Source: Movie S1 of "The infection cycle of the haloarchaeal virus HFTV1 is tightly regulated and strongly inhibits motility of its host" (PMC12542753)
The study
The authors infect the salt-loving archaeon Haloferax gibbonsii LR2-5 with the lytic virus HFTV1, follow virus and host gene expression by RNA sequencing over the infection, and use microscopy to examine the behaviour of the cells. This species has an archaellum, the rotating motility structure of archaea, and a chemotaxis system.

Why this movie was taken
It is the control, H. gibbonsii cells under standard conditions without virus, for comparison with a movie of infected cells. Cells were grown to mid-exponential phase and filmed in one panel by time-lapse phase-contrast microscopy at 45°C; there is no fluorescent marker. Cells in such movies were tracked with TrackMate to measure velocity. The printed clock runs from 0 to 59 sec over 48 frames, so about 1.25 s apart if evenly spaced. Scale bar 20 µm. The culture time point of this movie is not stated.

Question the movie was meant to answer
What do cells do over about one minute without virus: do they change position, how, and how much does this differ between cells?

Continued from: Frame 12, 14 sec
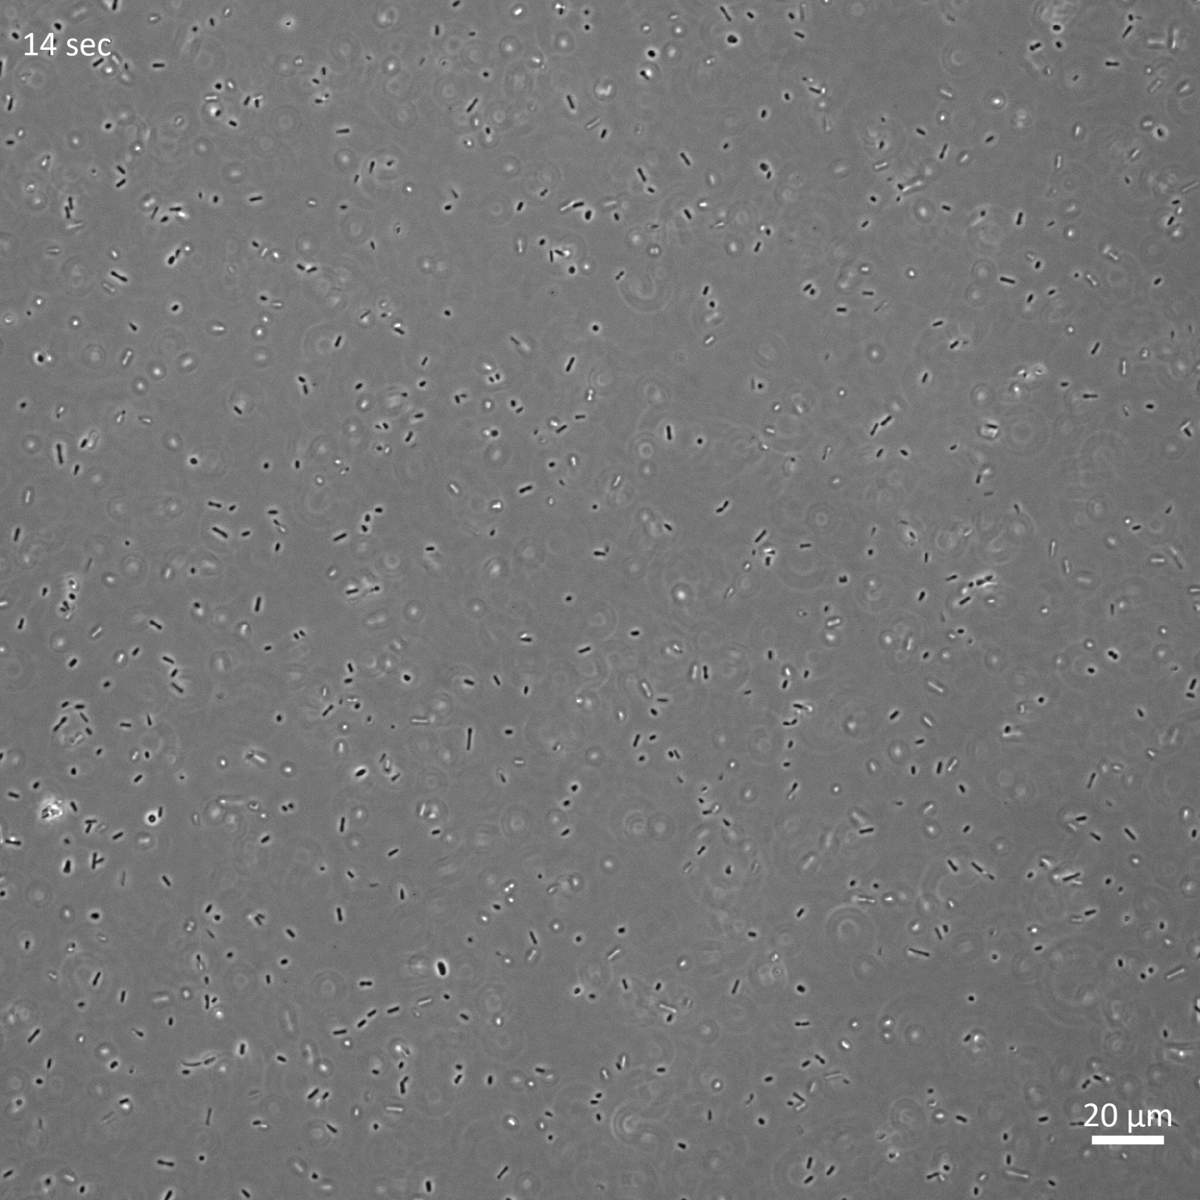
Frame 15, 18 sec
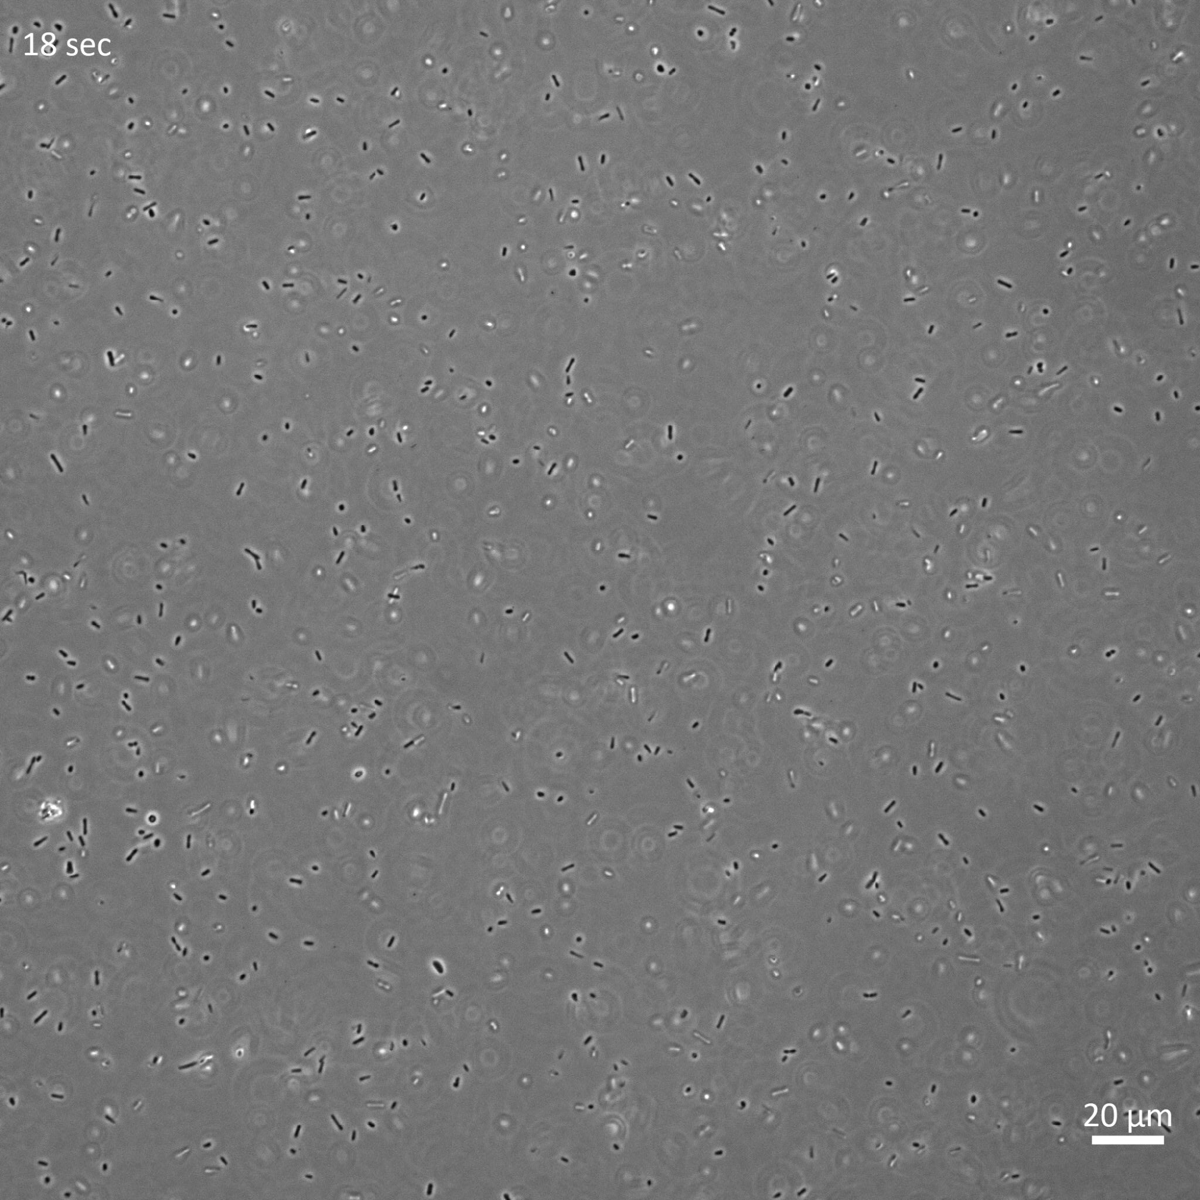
The swimmers mostly keep running, and one now shows how a heading can change without an evident reversal. A short rod covers about 8.5 µm (a little over 2 µm/s) as its axis swings progressively to a steep angle and its path bends with it. Rotational Brownian motion, or drag near the glass, probably does this while the archaellum keeps pushing; a switch between frames cannot be excluded.

A neighbouring rod instead takes three even steps along its axis, about 11 µm or 3 µm/s, ending against another cell. A longer rod, less certainly matched, goes about 18 µm, near 5 µm/s, its contrast changing as if it shifts depth; its shorter last step may be slowing or steeper travel.

Not every unattached cell swims: one long rod moves only about 2 µm while tilting, which Brownian motion alone could explain. The large clump and several cells stay fixed, one apparently tipping upright in place, as if held at one end.

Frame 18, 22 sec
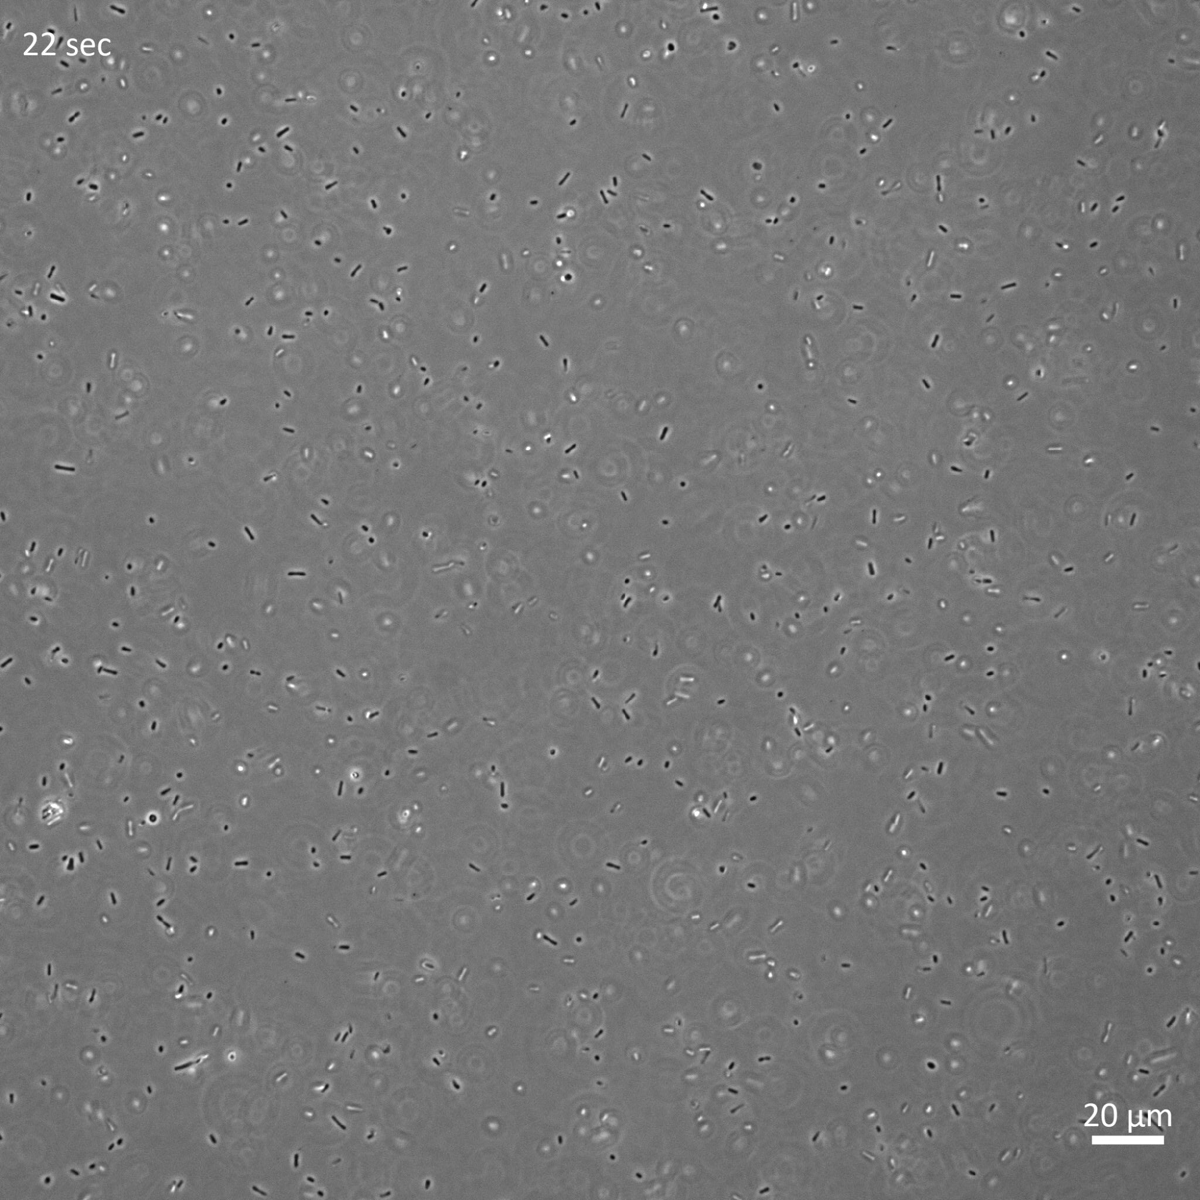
The swimmers keep running, but the population is now slower: the median speed of cells followed along straight runs is near 2.2 µm/s, against about 2.8 µm/s in the first 10 s, and runs above 4 µm/s have become scarce. The share of followed cells that swim stays near half, so the swimmers are slowing rather than stopping. Cooling on the stage would lower motor output and is one guess; falling oxygen or energy supply is another.

Two rods show what happens after contact: the pair touching at an angle separates. This is probably the swimmer that had just ended its run against a neighbour. One rod covers about 11 µm in three fairly even steps, near 3 µm/s, while its axis swings level. The other first shifts slightly aside, then moves away in nearly the opposite direction at roughly 2 µm/s, ending about 17 µm from its partner. Contact therefore neither stopped nor lastingly joined them. Collision or drag could have redirected them; a rotation switch is possible, but which pole leads cannot be seen.

The long, barely swimming rod shifts only about 3 µm but turns by more than 50° in one sense, which Brownian rotation could explain. The large clump remains fixed. Of two stout oval cells, one keeps its place but becomes a bright ring, as a cell held at one end would on tipping upright. The other, larger one shifts 2 to 3 µm as it fades from dark, so it is probably free and leaving focus.

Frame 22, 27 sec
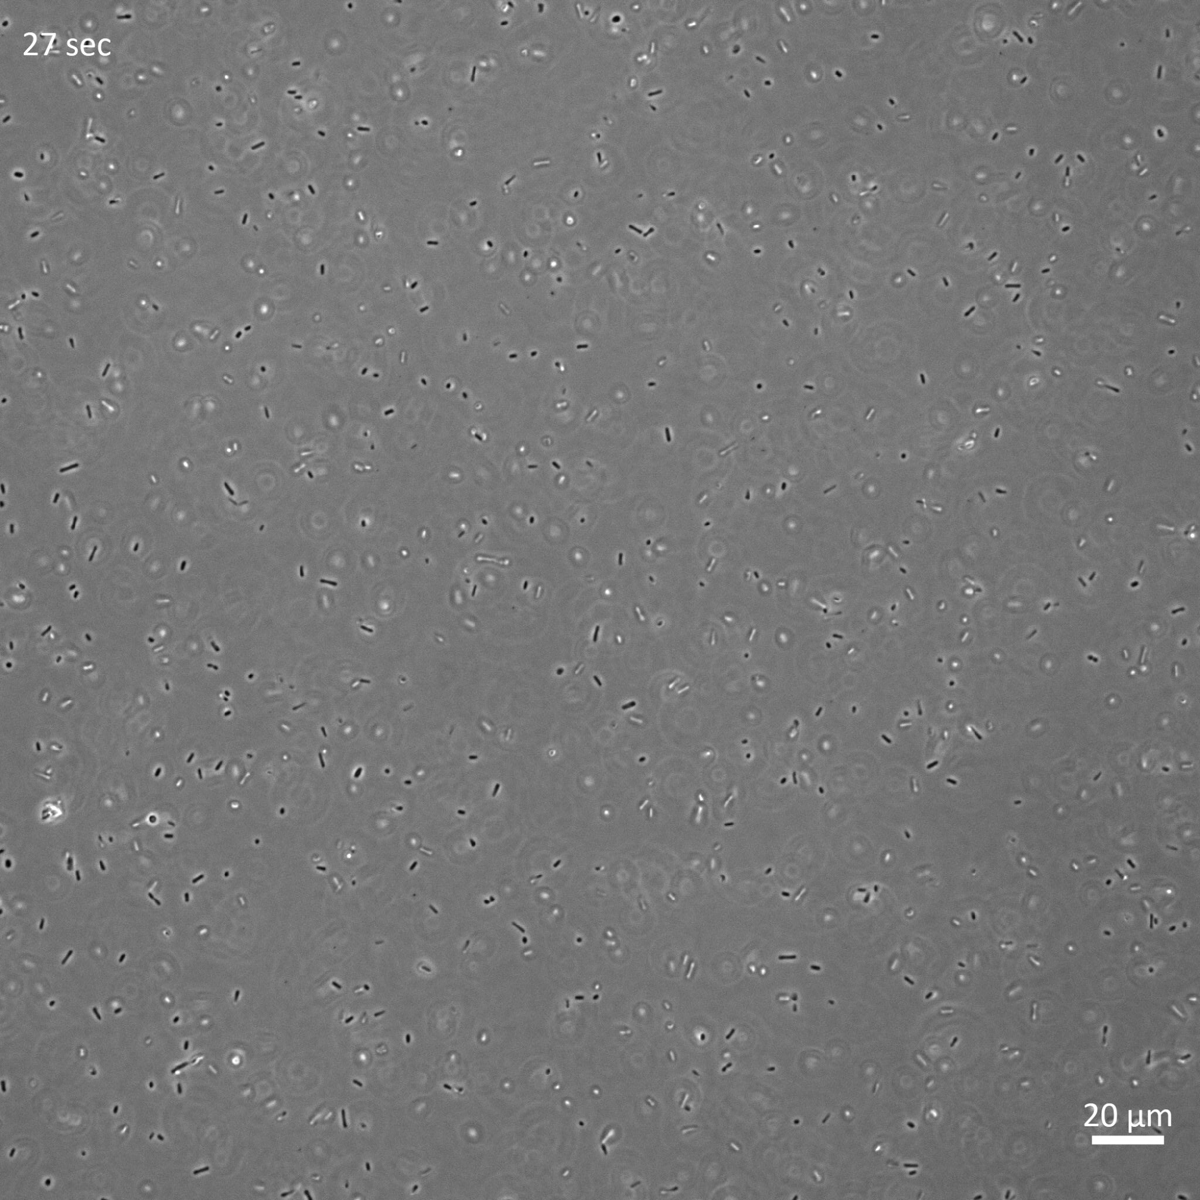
The swimmers keep running without a clear reversal, at a pace that stays below the first seconds: the median straight run is near 2.2 µm/s and almost none exceeds 4 µm/s. Individual slower cells still hold a steady drive. One rod covers about 14 µm along its long axis in four similar steps, near 2.7 µm/s. Another goes about 10 µm, or 2 µm/s, turning from bright to dark and back to bright, so it probably crosses the focal plane as it swims. Two neighbouring rods, matched only over the last three time points, move apart at about 2.5 µm/s, one nearly opposite its final heading to the other, so no shared current drives them. Even steps fit archaella keeping one rotation sense for seconds.

Beside them, a rod shifts only about 2 µm while turning from steep to shallow. Loose attachment or an idle archaellum with Brownian rotation could explain that.

The large clump stays fixed. The stout oval cell that had shown a bright ring lies dark again in the same place, so its brightening was reversible, which favours tipping upright on a held end over damage or lysis. The larger oval cell remains pale and has crept on slightly.

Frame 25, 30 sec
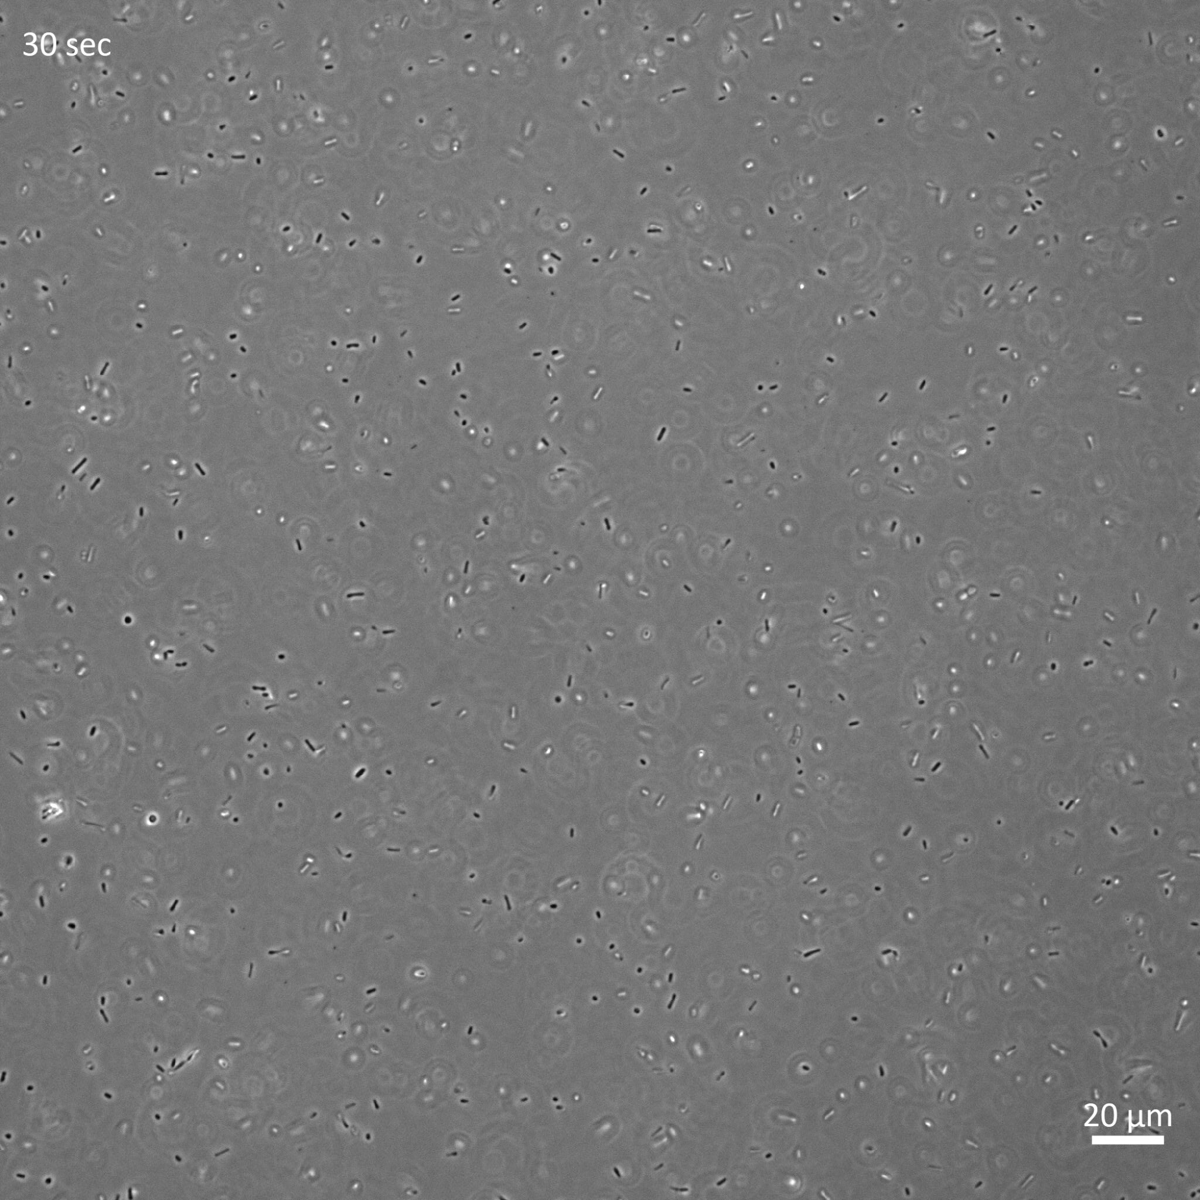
The swimmers keep running past cells that stay put, so swimming and fixed cells share the same few micrometres of liquid. A rod covers about 9 µm near its long axis in three steps, at about 2.4 µm/s, passing close beside another rod that remains within a micrometre or two of its place and near its original angle. An attached cell would also withstand a current, so this contrast alone does not exclude flow. A weak flow is in fact likely: cells that do not swim, chiefly those away from the plane of focus, share a slow drift of about 0.3 µm/s in one direction. The passing rod is several times faster than that, so its archaellum is the likelier drive.

Elsewhere two rods close from nearly opposite directions at roughly 2 µm/s or less and touch at an angle. Only one elongated, tilted body is then evident, so they may have aligned end to end or one may have left; a lasting bond cannot be inferred.

A long rod shifts only about 3 µm while turning roughly 30°, which Brownian motion could explain. The large clump stays fixed. No tracked rod clearly reverses, but these slower, easily matched cells do not represent the population average.

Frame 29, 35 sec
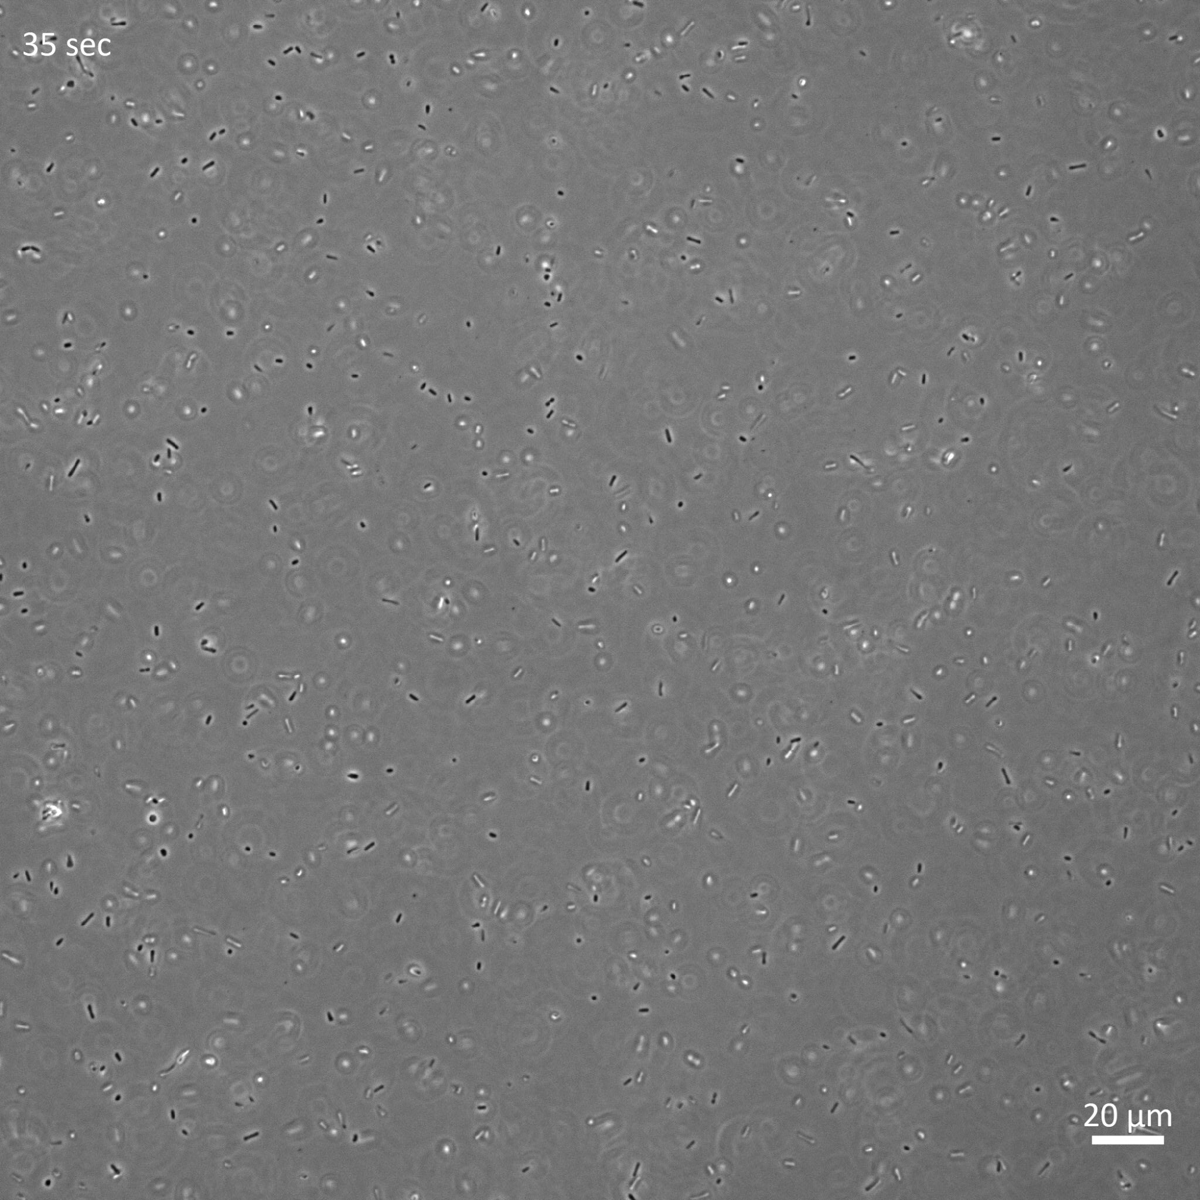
Swimming continues at the lower pace, with a median near 1.9 µm/s, and one rod now catches up with another. The trailing rod covers about 10 µm in 5 s, near 2 µm/s, while the rod ahead goes about 5 µm, near 1 µm/s, on a similar course; the distance between their centres falls from about 9 to 4 µm. The slower rod lies out of focus, so the two may be at different depths and contact is not shown. They end nearly in line, which in a single frame could pass for a joined pair, yet their unequal speeds point to independent swimmers rather than unseparated sisters. A single rod elsewhere goes about 8 µm, near 1.6 µm/s, while its axis steepens and its path bends with it; it does not reverse.

A short rod holds its place and angle for most of the interval, then looks foreshortened, probably tipping upright on an attached end. A dot-like cell beside the large clump, probably a rod seen end-on, also stays put, as does the clump.

